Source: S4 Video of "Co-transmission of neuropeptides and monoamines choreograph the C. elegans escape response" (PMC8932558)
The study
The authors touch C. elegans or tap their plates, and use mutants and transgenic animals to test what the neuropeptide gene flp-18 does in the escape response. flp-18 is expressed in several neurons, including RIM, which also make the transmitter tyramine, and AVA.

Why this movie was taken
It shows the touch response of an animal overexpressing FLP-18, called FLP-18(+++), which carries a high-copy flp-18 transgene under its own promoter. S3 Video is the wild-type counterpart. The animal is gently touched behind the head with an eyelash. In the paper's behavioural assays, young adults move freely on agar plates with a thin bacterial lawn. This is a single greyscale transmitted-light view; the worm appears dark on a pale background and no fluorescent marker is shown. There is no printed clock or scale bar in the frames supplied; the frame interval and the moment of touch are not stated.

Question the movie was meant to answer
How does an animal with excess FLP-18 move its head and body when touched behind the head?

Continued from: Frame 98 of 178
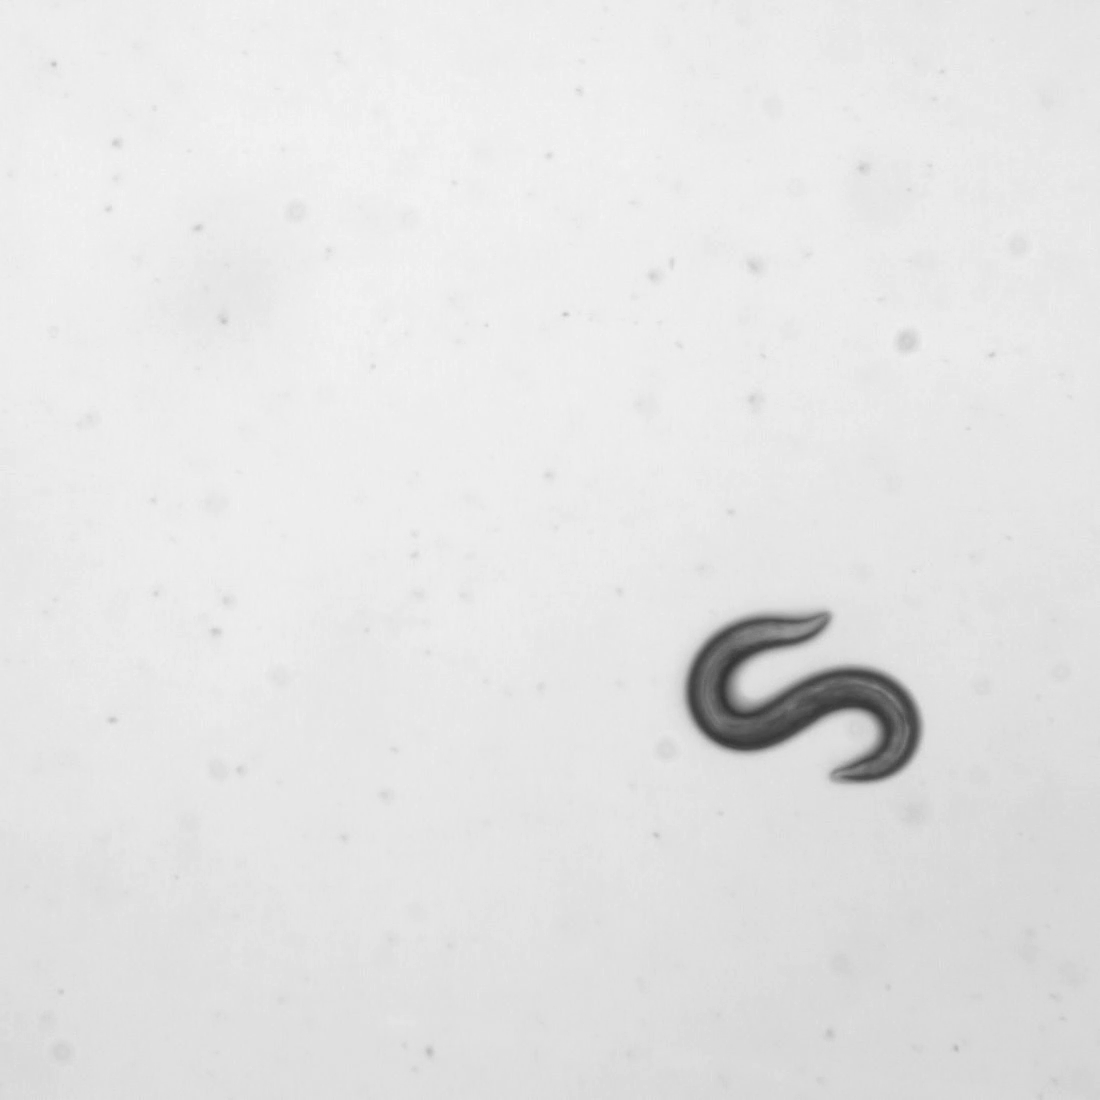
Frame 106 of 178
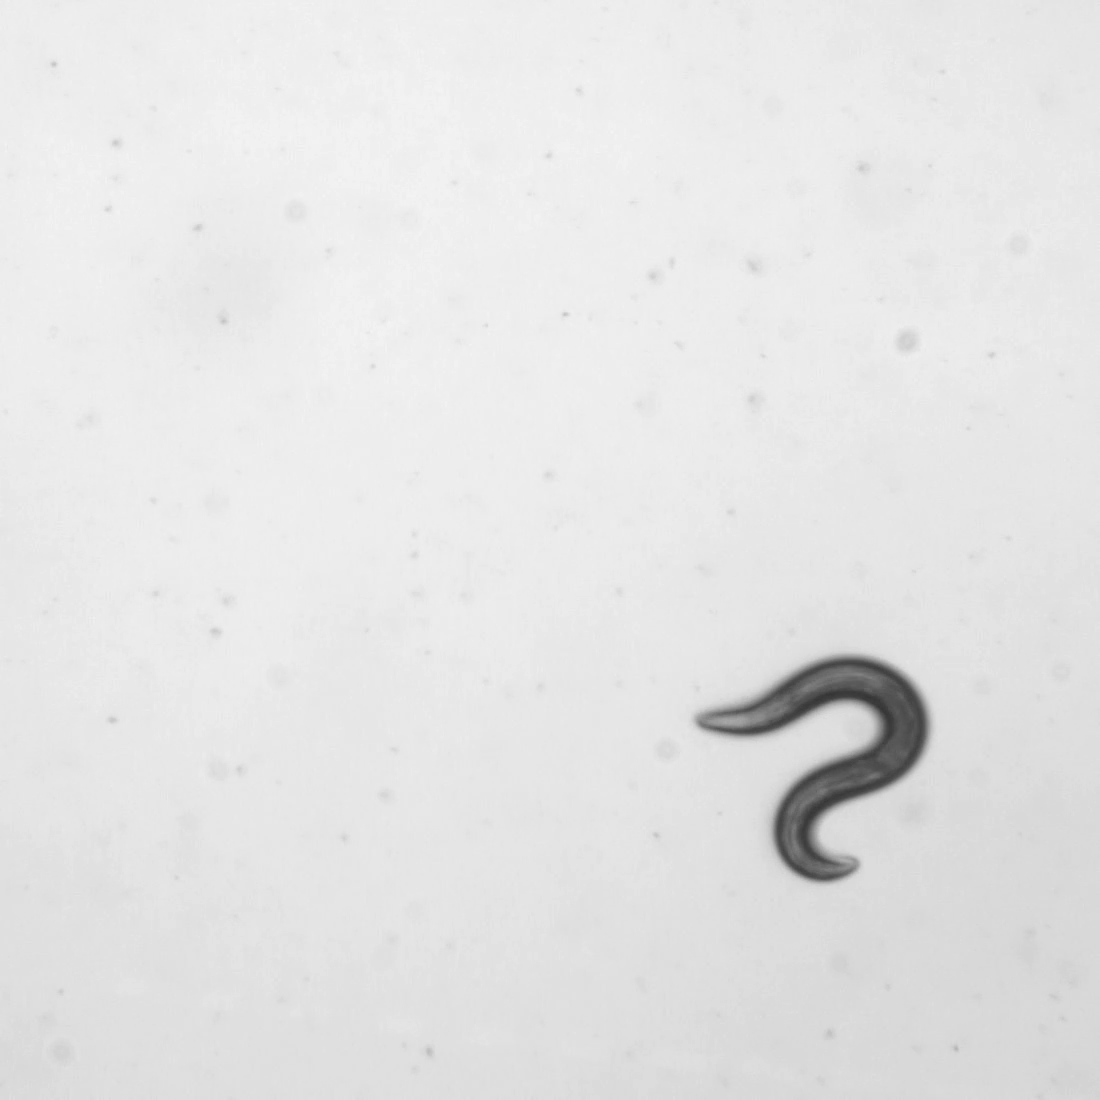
The worm is still reversing and adds almost another half-wave, but its backing slackens from about 5% to 3% of a body length per frame halfway through, so AVA-driven A-type motor neurons may be losing their hold. The hook that lay ahead of the tail stays nearly fixed on the agar and becomes the deep midbody bend as more anterior body enters it. The tail straightens out of it, then curls steadily the opposite way.

The head is first drawn around the older bend, keeping its curl, then straightens abruptly and swings the nose to about the outer edge of the old track, much as last time. As backing slackens, the head does not simply follow: the nose opens, flexes back toward its old curl for a couple of frames, and opens again. That quick flex is independent of the slow body wave, so the head motor circuit is probably still active and suppression by tyramine is incomplete.

In the wild-type S3 Video the nose bends smoothly, once per half-wave, while backing. Excess FLP-18 is a plausible cause of the difference, since the transgene is the planned change between the two animals, but one animal of each kind cannot establish it.

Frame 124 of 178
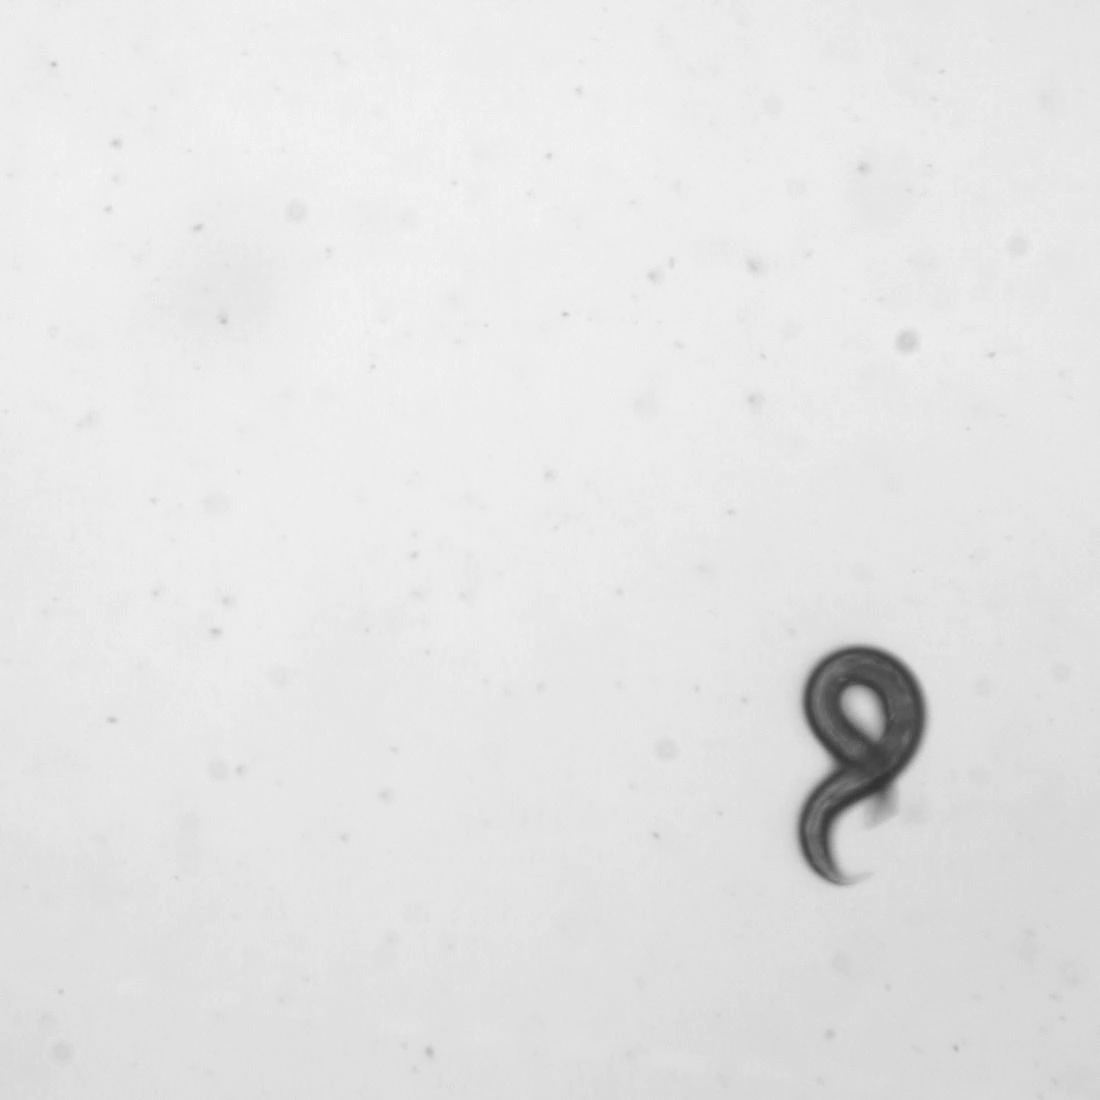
The worm ends its reversal and makes a deep escape turn, switching from AVA-driven backing to forward propulsion. At first the tail still leads, at barely half the early pace, and the nose makes one more quick flex against its bend as it is drawn into the anterior bend. This time the head does not then uncurl as in earlier waves: it tightens over several frames until the nose meets the body, as tail progress stops. The tail then draws back in along its path while the head pushes across the body and emerges blurred on the far side, showing that B-type motor neurons have probably taken over.

The head curl starts before the tail reverses direction, so it is not just a by-product of forward thrust; turning motor neurons are probably contracting one side of the neck. In wild type, other work shows that this turn is ventral, involves SMD and RIV neurons, and is helped by tyramine inhibiting GABAergic neurons through SER-2 [PMC3614513]. The ventral side cannot be identified here.

In the wild-type S3 Video the head also curls until the nose meets the body, but it then slides along the body without crossing it in this way. Excess FLP-18 may deepen the curl to the point of crossing, though one turn from each animal is weak evidence.

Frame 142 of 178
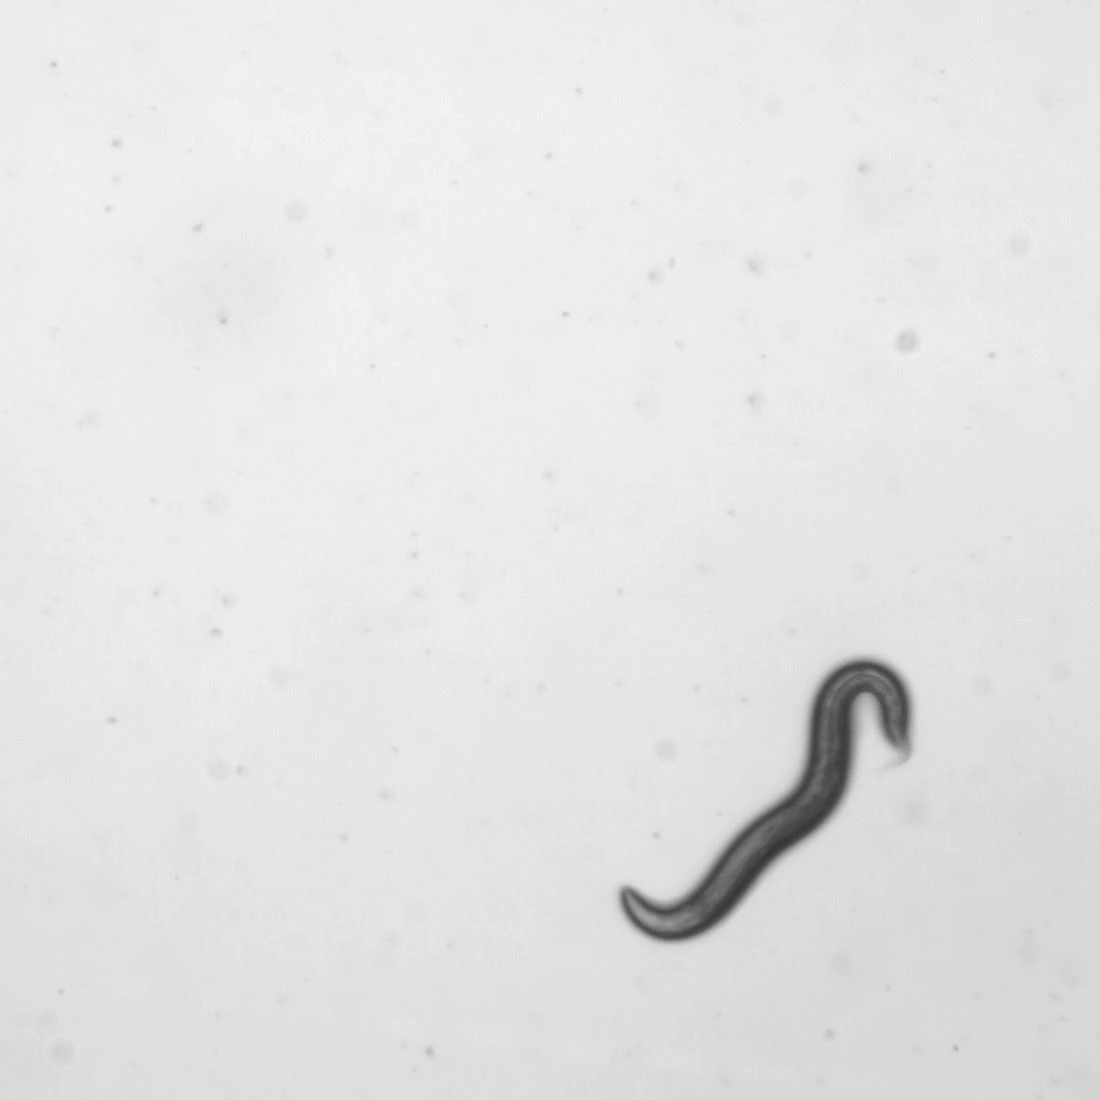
The worm resolves its deep turn and crawls forward away from it, so the escape has moved into its final phase. The head does not keep going across the body, as my last note might have implied. It swings back over the tail as the loop opens, so the extreme one-sided neck contraction is relaxing or being countered by muscle on the outer side.

The nose then pushes ahead while the old turn stays nearly fixed on the agar and the posterior body slides around it, as expected if AVB and B-type motor neurons now dominate. The head bends away from the turn's side, then toward it, then curls strongly away again, showing that head and neck alternation is back and suppression has probably lifted as RIM's tyramine release falls.

The new heading lies roughly at a right angle both to the course before touch and to the direction of backing, so this turn redirects the worm without fully reversing it. The wild-type animal of the S3 Video also ends up nearly at a right angle to its old course. So far, the new anterior bends are shallower than those during backing, so any effect of excess FLP-18 on bend depth is not equally strong in every phase.

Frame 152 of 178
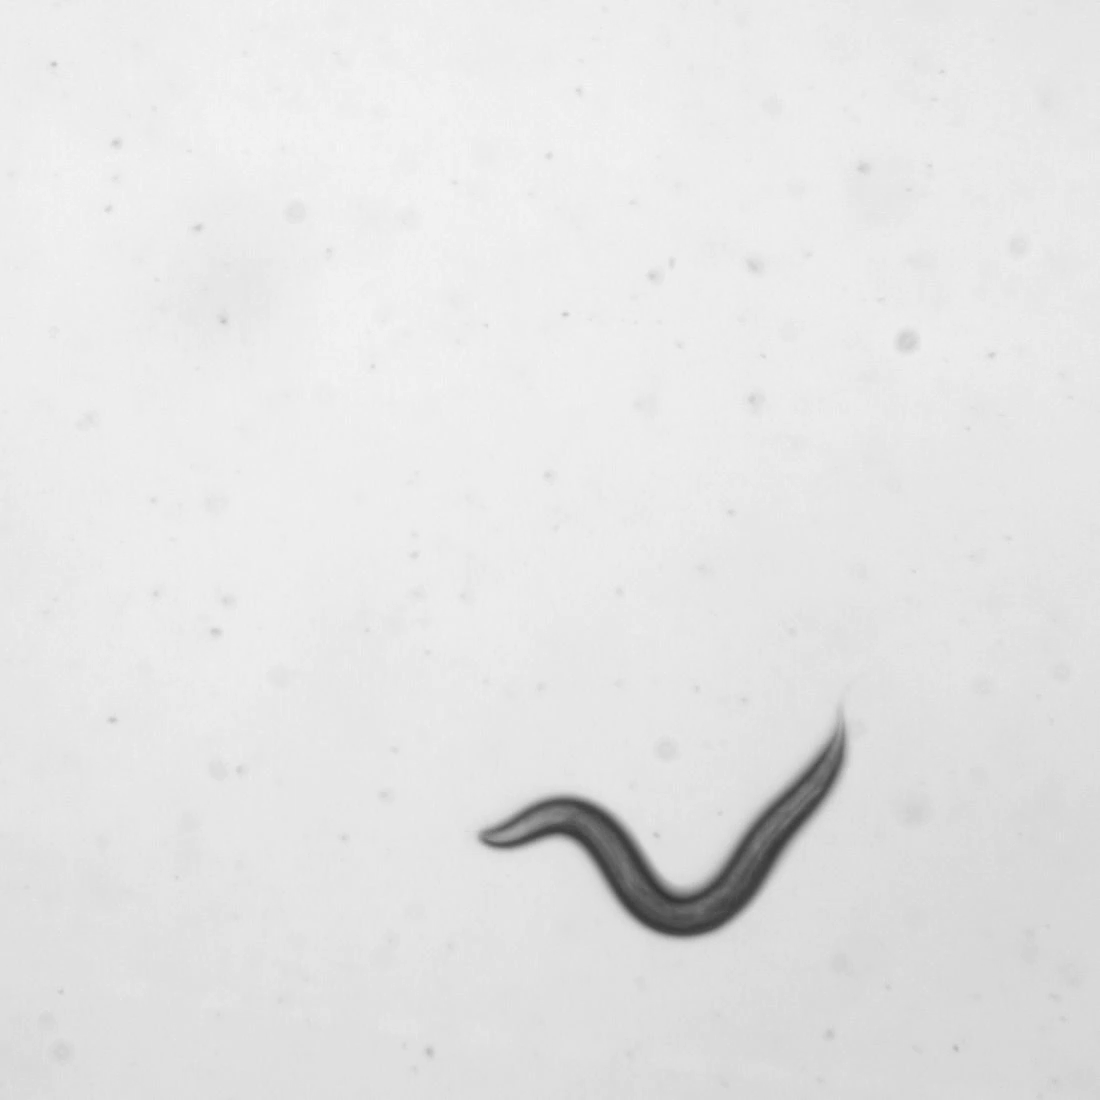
The worm has settled into forward crawling, and the escape turn is now passing off the end of its body. It advances by roughly a third of a body length. The tail is pulled around the nearly fixed old turn and straightens as it leaves it, which fits bends passing head to tail under B-type motor neuron drive.

The head is clearly active. Its curl opens briefly, then tightens again before the neck bend reverses, and the nose sweeps across to the opposite side. That short extra swing is superimposed on the slower body wave, so head muscles are again working semi-independently, as before touch. This supports the loss of head suppression, probably because RIM releases less tyramine during forward movement.

The curl noted last time becomes a marked midbody bend, held in place as the body slides through it. The new bends therefore deepen as they pass back, though not to the U-shapes seen in backing. Excess FLP-18 could contribute, but normal forward undulation also explains this.

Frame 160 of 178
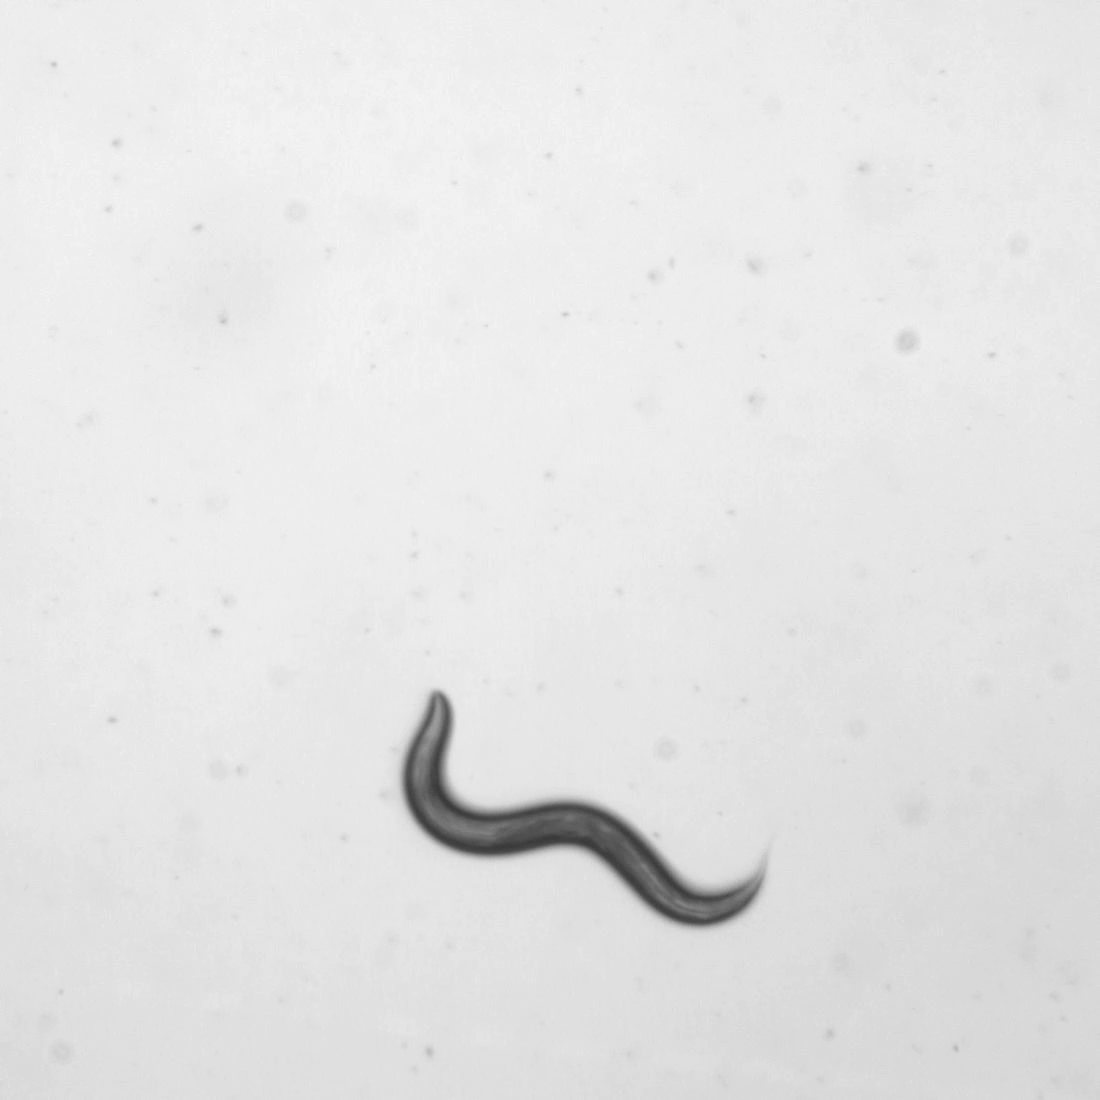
The worm keeps crawling forward and lays down the next half-wave, so the escape has given way to ordinary locomotion, probably still under AVB and B-type motor neuron drive. It advances by about a third of a body length. The two body bends hold nearly the same places on the agar while the tail is drawn down into the rear one.

The head swings actively ahead of this wave. It bends sharply to the opposite side, opens for a moment, then curls again into a deeper neck bend before its tip flexes slightly back. This quick open-and-curl, seen for a second time since the turn, supports semi-independent foraging movement by the head motor circuit, with tyramine-driven suppression lifted.

The earlier neck bend flattens as it reaches midbody, so a deep head curl is not always passed back at full depth. Any excitatory effect of excess FLP-18 is therefore not obvious as uniformly exaggerated forward bending, though no wild-type animal is available here for comparison.

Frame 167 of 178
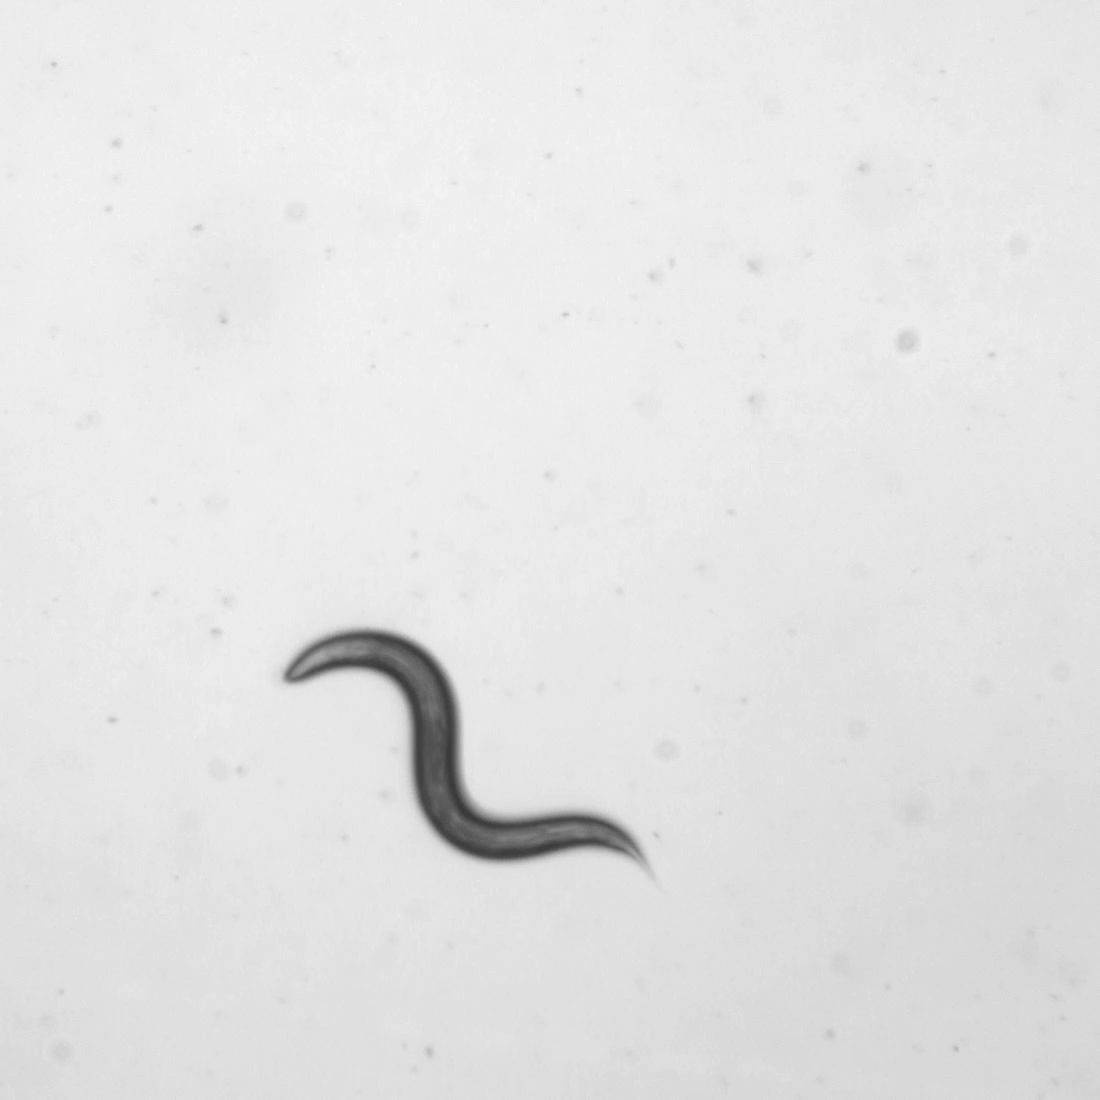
The worm continues ordinary forward crawling and adds another half-wave, so the escape state has not visibly returned and AVB and B-type motor neurons probably still dominate. It advances by roughly a third of a body length. The tail is pulled out of the rear bend along the existing path, while the former neck bend stays almost fixed on the agar and now lies behind midbody.

The nose first hooks to the opposite side, its tip then flexes briefly back, and within two frames the head curls again into a broad neck bend. This third open-and-curl since the turn falls at a similar point in each half-wave. The head therefore seems to run a faster rhythm over the body wave, as expected with tyramine-driven suppression lifted.

Unlike the bend that flattened in the last interval, this one keeps most of its depth as it passes backward. Bend depth therefore varies between half-waves, making it weak evidence for an effect of excess FLP-18.

